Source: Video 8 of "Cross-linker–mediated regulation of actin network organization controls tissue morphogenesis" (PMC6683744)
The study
The authors film living Drosophila embryos during cellularization, when plasma membrane furrows grow inward between the cortical nuclei and divide the syncytial embryo into cells. An actomyosin network lies at the leading edge of the furrows, at the base of the forming cells. They test how proteins that cross-link actin filaments affect this network, using mutants and nanobody-mediated knockdown of YFP-tagged proteins.

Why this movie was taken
It combines two perturbations in one embryo: loss of Bottleneck (bnk−/−) and knockdown of the cross-linker Fimbrin. Grey shows Sqh::mCherry, a myosin-II probe. Upper panel: top view of the basal network; the paper calls the dark holes in this network basal openings. Lower panel: sagittal section of the same embryo, apical side up; the paper infers nuclei from the lack of myosin signal. The scale at top left gives furrow ingression depth in µm; the clock is in minutes. Confocal, one frame about every 3.3 min. Scale bar 20 µm.

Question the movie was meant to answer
In a bnk mutant embryo with reduced Fimbrin, how do the organization of the basal myosin network, the size and shape of its openings, and furrow depth behave over time?

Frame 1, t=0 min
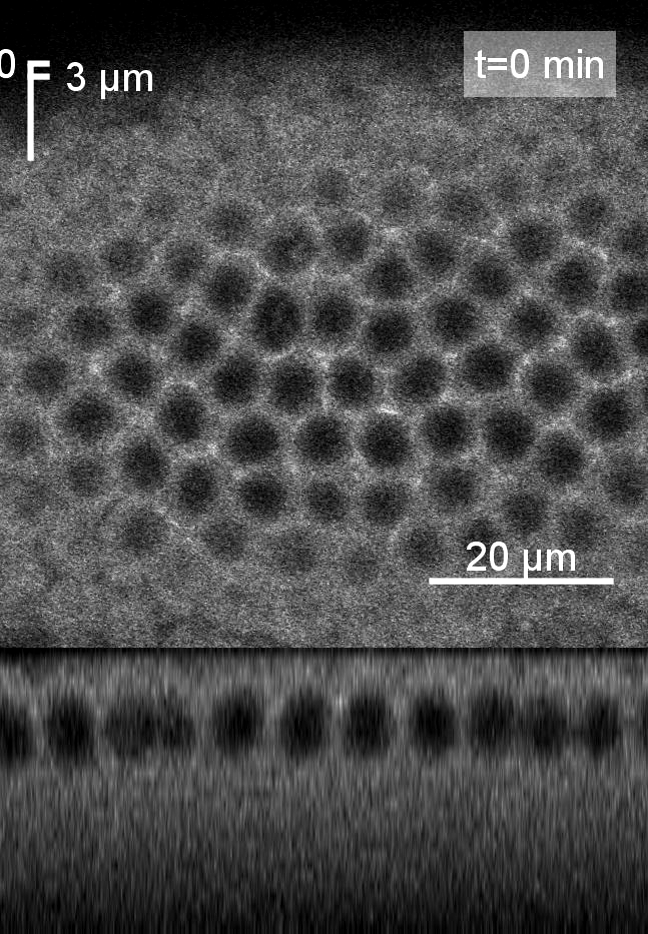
The syncytial Drosophila embryo holds a single layer of nuclei beneath its surface, and cellularization encloses each one as plasma membrane furrows grow inward between them. Actin and myosin-II gather at the furrow tips and link up across the cortex. From other work, Bottleneck normally holds this network in a tense, polygonal arrangement early on; as Bottleneck is lost, the network reorganizes into separate rings that constrict and narrow the cell bases. Without Bottleneck, rings form and contract too early, often pinching the nuclei. Fimbrin bundles actin filaments, and such cross-links can help transmit myosin force, so this embryo asks whether reducing Fimbrin tempers the premature contraction.

At this moment the embryo is just starting, with furrows about 3 µm deep. Myosin-II is still largely diffuse in the cytoplasm, with only short, patchy enrichments between nuclei, so a continuous network has not yet assembled and no distinct contracting rings are visible. The dark, mostly round areas, roughly 6 µm wide, probably reflect nuclei excluding the probe more than mature basal openings. In the sagittal section the nuclei sit in one row near the surface, rounded to slightly elongated and not visibly constricted, although their spacing is a little uneven.

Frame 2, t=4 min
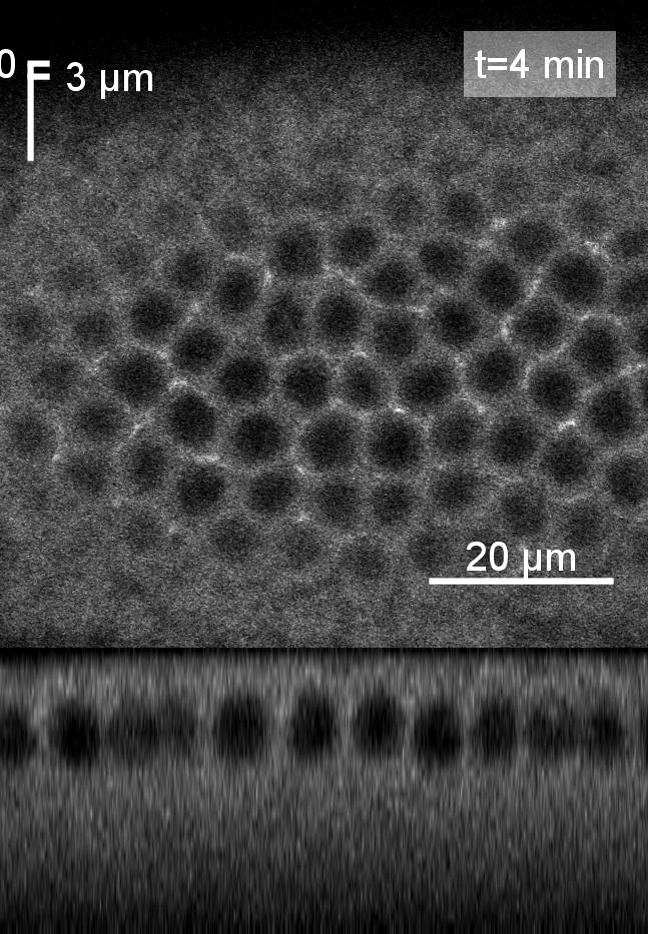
Myosin-II is beginning to concentrate at the furrow tips between nuclei, the first step in building the basal network. Narrower, sharper segments and bright spots now stand out between nuclei, and a few run as curved lines past two or three neighbours. The movie does not show where this myosin comes from. In other embryos, tension-driven flow along the cortex carries myosin puncta to the furrows first, and direct recruitment from the cytoplasm follows (PMC4958320), so flow is the likelier source at this stage.

The network is still patchy: many nuclear borders carry little myosin, and no opening has a complete ring. Furrows remain at about 3 µm, consistent with the slow early phase of ingression known from other embryos. The dark areas stay mostly round and similar in size, and in the sagittal section the nuclei keep their full width without basal pinching. Myosin accumulation therefore precedes any visible constriction, and it is too early to judge what reducing Fimbrin does to contraction in the absence of Bottleneck.

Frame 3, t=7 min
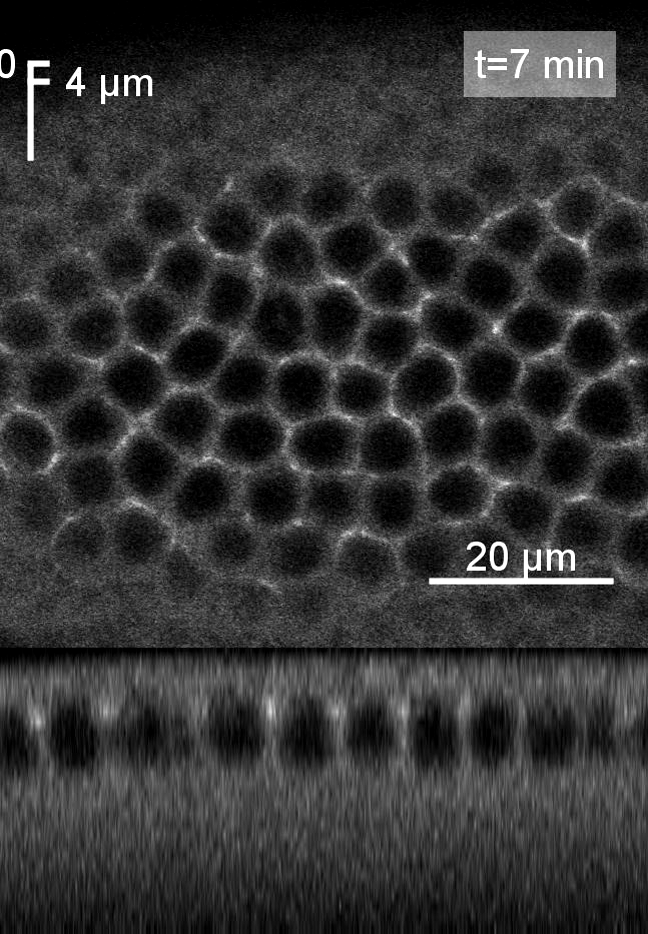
Myosin-II has now joined into a nearly continuous network across the cortex, so most nuclei sit inside a myosin-bounded opening. The isolated segments of the previous frame have extended and met at shared corners. The cytoplasm below the nuclei stays as bright as before in the sagittal section, so the network forms without a visible drain on the cytoplasmic pool; the thinner haze in the top view probably reflects display scaling. Accumulation remains uneven, with some borders and junctions much richer than others.

In the sagittal section, myosin forms distinct spots between the upper parts of the nuclei, marking furrow tips that have advanced only to about 4 µm. The furrows have therefore begun to pass alongside the nuclei, where early contraction could squeeze them.

No such squeezing is visible: nuclei keep their width, and openings, about 5.5 µm across, have not shrunk. Several have smoothly curved edges, while others are more angular with shared straight borders. The curved edges may signal early ring formation, expected without Bottleneck, but neighbours still share most borders, and the rounded nuclei could also shape them.

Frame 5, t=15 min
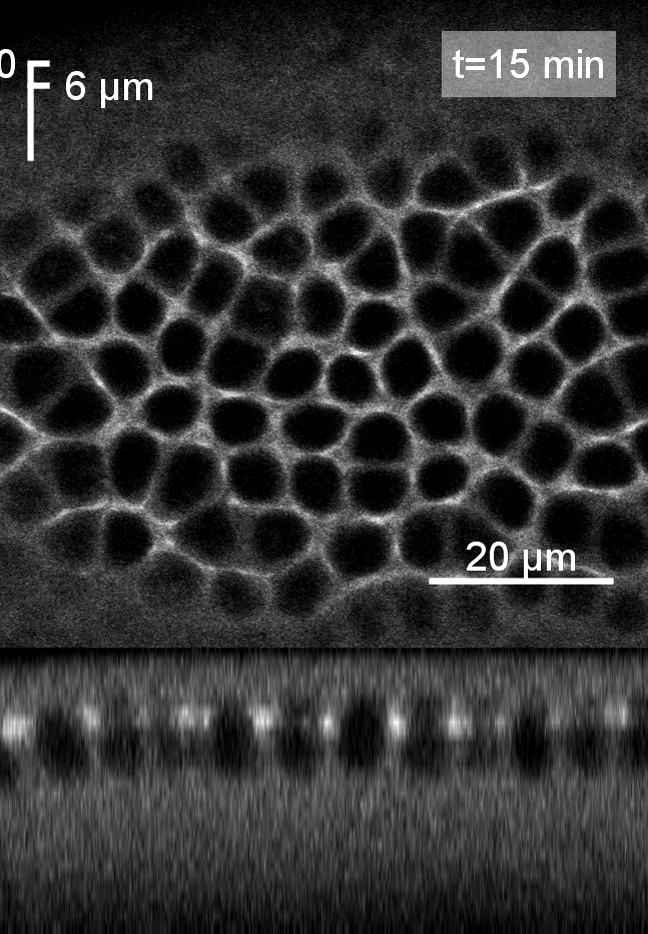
Myosin-II has loaded strongly onto the furrow tips, and the basal network is now continuous and probably under uneven tension. The myosin spots between nuclei in the sagittal section are much stronger, while furrows have deepened only from about 4 to 6 µm, still slow ingression.

Many central openings have smooth outlines, with broader myosin where several meet, but as a group they are still connected, often elongated and angular, and about 5.5 µm wide, no narrower than at 7 min. At the same depth the study's control embryo has similar openings, whereas its bnk-only embryo already has small round ones of about 4.3 µm. The early rounding and contraction expected without Bottleneck are therefore not seen here.

Elsewhere, nearly straight myosin cables run past several nuclei, while the borders between some paired neighbours are faint, so two or three nuclei seem to share one strong outline. The cables are probably pulling taut and the weak borders yielding, giving triangular and elongated openings; faint borders could also lie at a different depth. No nucleus is clearly pinched. The difference from the bnk-only embryo fits a milder contraction with reduced Fimbrin, though it rests on one embryo of each kind.

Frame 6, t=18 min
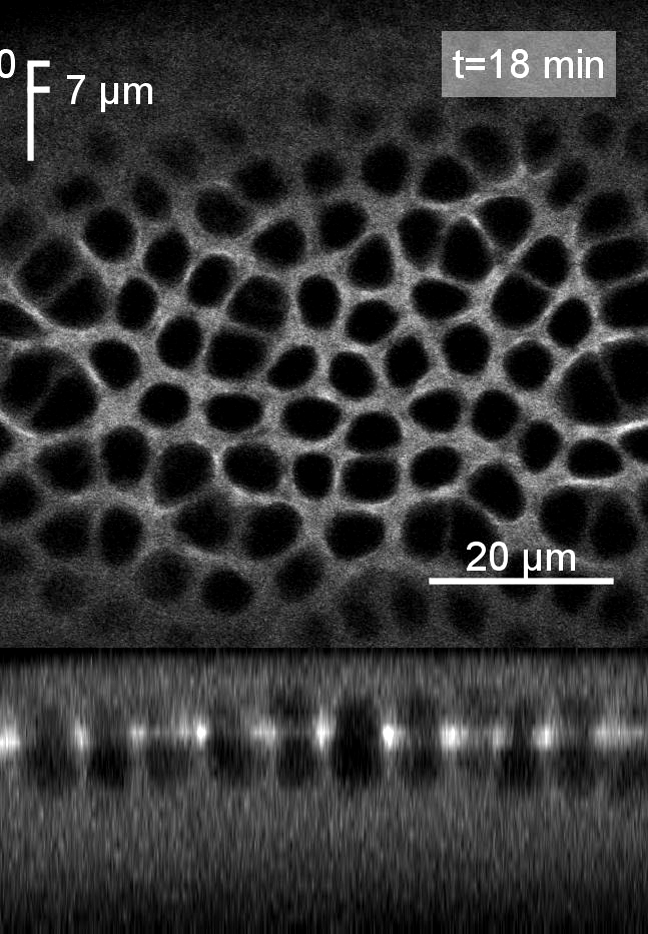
Actomyosin contraction is only now starting to narrow the basal openings, at a furrow depth of about 7 µm. Central openings have shrunk slightly, from about 5.5–5.7 to 5.2–5.3 µm across, and many have drawn away from their neighbours, so thin shared borders have become broad myosin-filled spaces. The network is beginning to turn into individual rings, though they remain embedded in a connected myosin sheet and vary from round to oval or angular. The onset is not clearly premature: the study's control embryo also begins rounding near this depth, with openings of about 5.3–5.6 µm, while its bnk-only embryo has already narrowed to about 4.3 µm.

Contraction is uneven. Several neighbouring pairs stay large inside one curved outline, separated only by a thin, weak myosin line. Because these partitions persist as the furrows deepen, they are more likely truly myosin-poor than simply out of the imaged plane; the stronger outer outline probably carries most of the tension.

Myosin spots beside the nuclei are sharper, and the front now crosses them near mid-height. Dark nuclear material lies above and below it, but no nucleus is clearly bottle-shaped. The bright rims can make a nucleus look waisted, as they also do in the control, so mild squeezing cannot be ruled out.

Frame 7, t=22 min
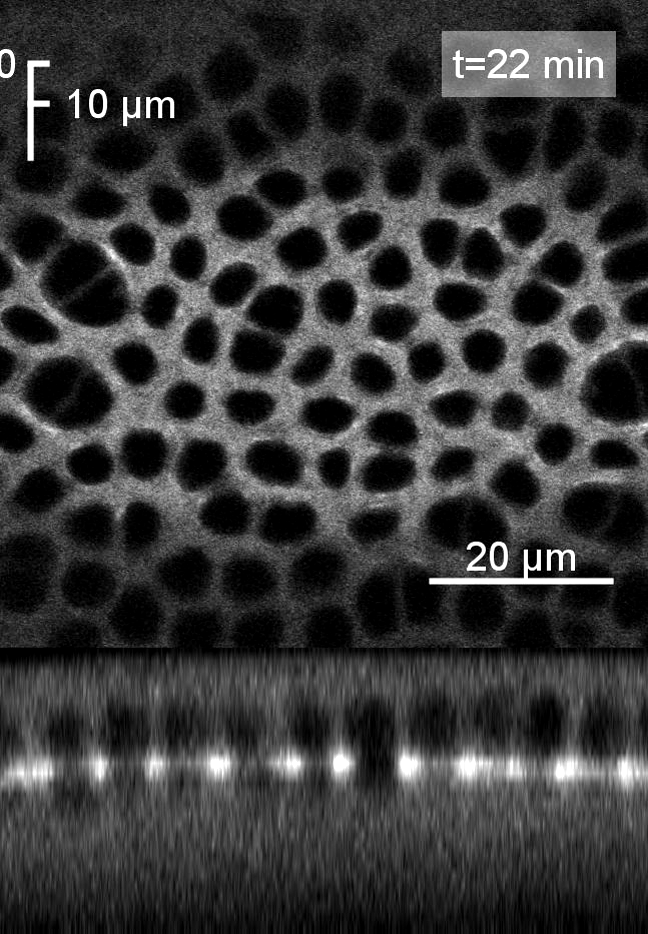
Furrow ingression has sped up while the basal rings keep closing: the front went from 7 to 10 µm in this interval, after advancing only about 1 µm in the previous one. Central openings have narrowed further, to about 4.7 µm, and the myosin-filled spaces between them have widened. Individual rings are probably each contracting inward, but they remain embedded in one connected sheet, and their sizes and shapes still vary.

The largest openings shared by neighbouring pairs have become smoother and rounder instead of closing, staying about 8–10 µm across with a thin, weak partition inside. This supports the idea that the strong outer outline carries most of the tension and acts as a single ring around two units.

The myosin front now lies near the lower ends of most nuclei. The openings are still as black as before, so nuclei probably still fill them, and at least one nucleus clearly extends through the front. Most dark nuclear material now lies above the front, with only faint traces below. At this depth the bnk-only embryo still holds much of its nuclear material below narrow openings of about 3.7–3.9 µm. Here the nuclei seem to be passing through wider rings, with no clear bottle shapes, so severe squeezing has apparently been avoided.

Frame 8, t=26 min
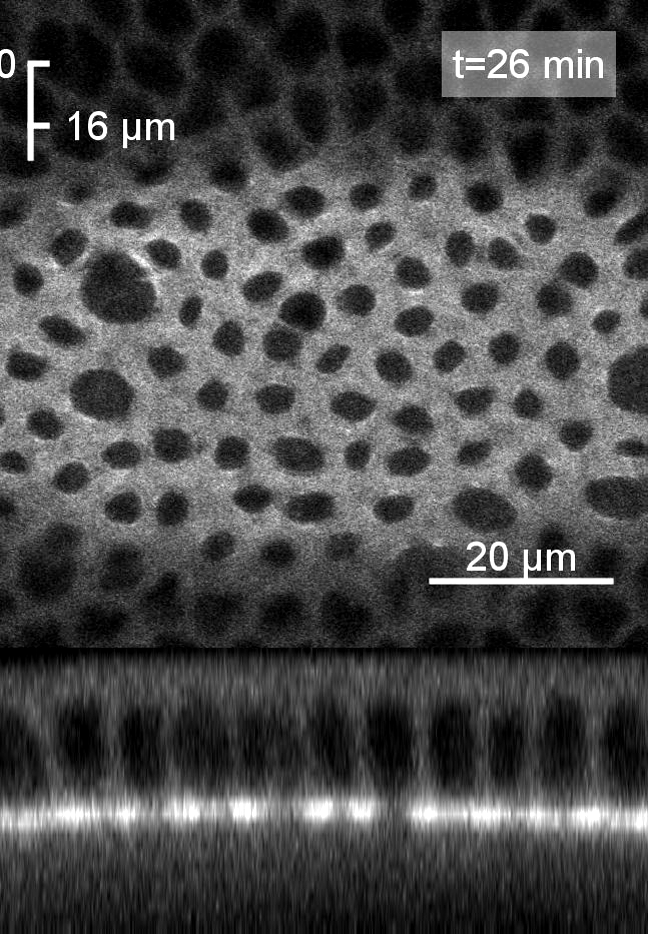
The furrow front has now cleared the nuclei, and ingression is fast: 10 to 16 µm in this interval, against 3 µm in the last. In the sagittal section, the nuclei have lengthened to about 9 µm, from about 7 µm at 15 min, and stand with smooth sides roughly 3 µm above a nearly continuous myosin layer. Inside the openings, the deep black of probe-excluding nuclei has given way to grey, probably cytoplasm below them.

Contraction continues, with most central openings narrowing to about 3.5–4 µm and myosin spreading across the widened spaces between them. No bottle-shaped nuclei appear, so the nuclei seem to have escaped severe pinching, though the movie alone cannot attribute this to reduced Fimbrin.

Pairs that shared one outline now have two fates. The largest openings shrank to roughly 6–8 µm and lost their inner partitions at this level, with a short stub left on the rim of one; those weak furrows may have broken, retracted or lagged behind, and each such pair now shares one basal ring. Other pairs, including one near the centre, keep a partition and remain two touching openings.

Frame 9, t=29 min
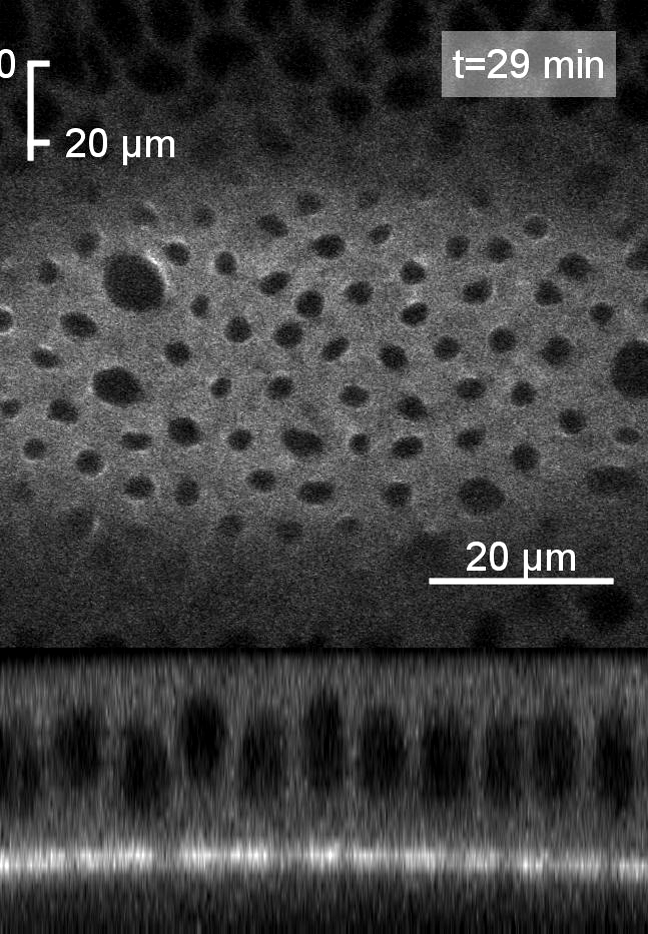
The basal rings keep constricting now that the nuclei are out of the way, as the furrows deepen from 16 to 20 µm. Ingression is still fast but slower than in the previous interval. Most central openings have narrowed to about 2.5–3 µm, and bright myosin rims edge several of them. The study's control embryo still has openings of about 4.2 µm at this depth, while its bnk-only embryo has about 2.3 µm, so constriction is now closer to the mutant's than to the control's. Myosin fills the wide spaces between rings, so the rings probably contract within a still-connected basal sheet.

The large shared openings also close, to about 5–6.5 µm. They remain undivided at this level, so each probably forms the base of a compartment holding more than one nucleus. Their wider starting size may explain why they lag behind. The paired openings that kept a partition have instead pulled apart into separate rings with myosin between them.

In the sagittal section, about 5 µm of cytoplasm separates most nuclei from the myosin layer. The nuclei are smooth ovals at staggered heights, supporting their escape from severe pinching. Openings fade toward the embryo's flanks because the imaged plane crosses the cells above their bases there, not because those rings have closed.

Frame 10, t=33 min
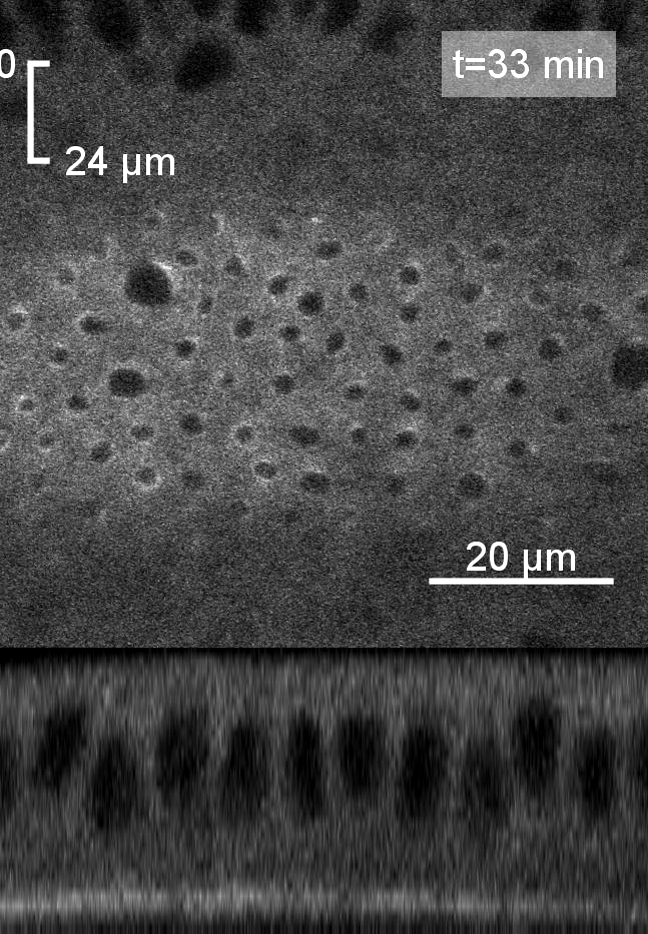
The basal rings keep tightening as the furrows deepen from 20 to 24 µm, at about the same pace as in the last interval. Most central openings are now about 2 µm wide, and a few are smaller and grey inside, so they are hard to resolve but not demonstrably sealed. Distinct thin myosin rims now surround many small openings, suggesting that myosin is concentrating at each ring edge as it closes, while diffuse signal still fills the wide spaces between rings.

The large shared openings shrink too, to roughly 3.5–5 µm, without regaining a partition. They can therefore still contract but remain behind their neighbours.

In the sagittal section, the nuclei have lengthened again, to about 12 µm from roughly 10 µm, as the cells around them grow taller. They stay smooth and unpinched, and the myosin layer lies about 8 µm below most of them. The layer looks much dimmer; myosin may be leaving the basal sheet, but light loss with depth and bleaching could also explain this, so it does not show that contraction is weakening.

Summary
Furrows enclose the cortical nuclei of this embryo while actomyosin at their tips links the cell bases and contracts. Myosin-II was mostly diffuse at 0 min, began concentrating at furrow tips at 4 min and formed a nearly continuous network by 7 min, with furrows at about 4 µm. Openings stayed about 5.5 µm wide, often angular or elongated, through 15 min, and first narrowed slightly by 18 min at 7 µm depth. Tension was probably uneven, as some neighbouring pairs sat inside one strong outline with a weak partition. The front sped up after 18 min and was clear of the nuclei by 26 min, at 16 µm. The largest paired openings had lost their partitions at this level by then, while other pairs stayed divided and separated into two rings by 29 min. Nuclei lengthened from about 7 µm at 15 min to 12 µm at 33 min. Constriction continued to 33 min, when furrows reached 24 µm and most central openings were about 2 µm wide, with larger ones at 3.5–5 µm. Openings were not demonstrably sealed, and the rings still lay in a connected myosin-containing sheet.

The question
The network passes from patchy (0–4 min) to continuous but irregular (7–15 min), then to separate openings that constrict gradually (18–33 min). Openings vary from round to oval or angular, and a minority are oversized. Furrows deepen slowly from 3 to 7 µm over 18 min, then reach 24 µm by 33 min. Matched by depth, early openings resemble those of the study's control embryo in size: at 6–7 µm they are about 5.2–5.7 µm wide here, 5.3–5.6 µm in the control and 4.3 µm in the bnk-only embryo. Premature contraction is therefore largely absent, and no bottle-shaped nuclei appear in the sagittal section. The correction is partial. The network is more irregular than the control's, and by 20 µm the openings (about 2.6–2.9 µm) are closer to bnk-only (2.3 µm) than to control (4.2 µm). The comparison supports reduced Fimbrin tempering the early contraction caused by loss of Bottleneck, but it rests on one embryo of each kind.

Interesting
First, some neighbours share one ring after their partition weakens (15–22 min) and disappears at this level (26 min), while other weak partitions survive and their rings separate. In dunk mutants, loss of cortical myosin from edges misdirects flow and makes the network irregular (PMC4958320), so edges here may likewise lose myosin and break under uneven tension, leaving multinucleate compartments. The merged rings are clear; furrow rupture is a guess, since the furrows might only lag. A membrane marker imaged in volume, with laser cuts of outlines and partitions, would test this.

Second, from 26 to 33 min large openings lose about 35–45% of their width and small ones about 45%. Larger rings therefore close faster in absolute terms, so their lag may reflect starting size. Ring speed might scale with perimeter, as total constriction rates do in nematode cytokinesis (PMC6063732). Confidence is low to moderate; tracking many rings at finer time steps would test it.

Third, ingression is fastest (10 to 16 µm) as the front clears the nuclei. The control also accelerates at this depth, so the normal fast phase might simply coincide. The bnk-only embryo, however, creeps from 9 to 11 µm over about 12 min while its nuclei bulge below narrow rings, and speeds up as they clear. Trapped nuclei may therefore obstruct furrows, and wider rings here may spare them that delay. Displacing nuclei or comparing locally delayed furrows would test this.

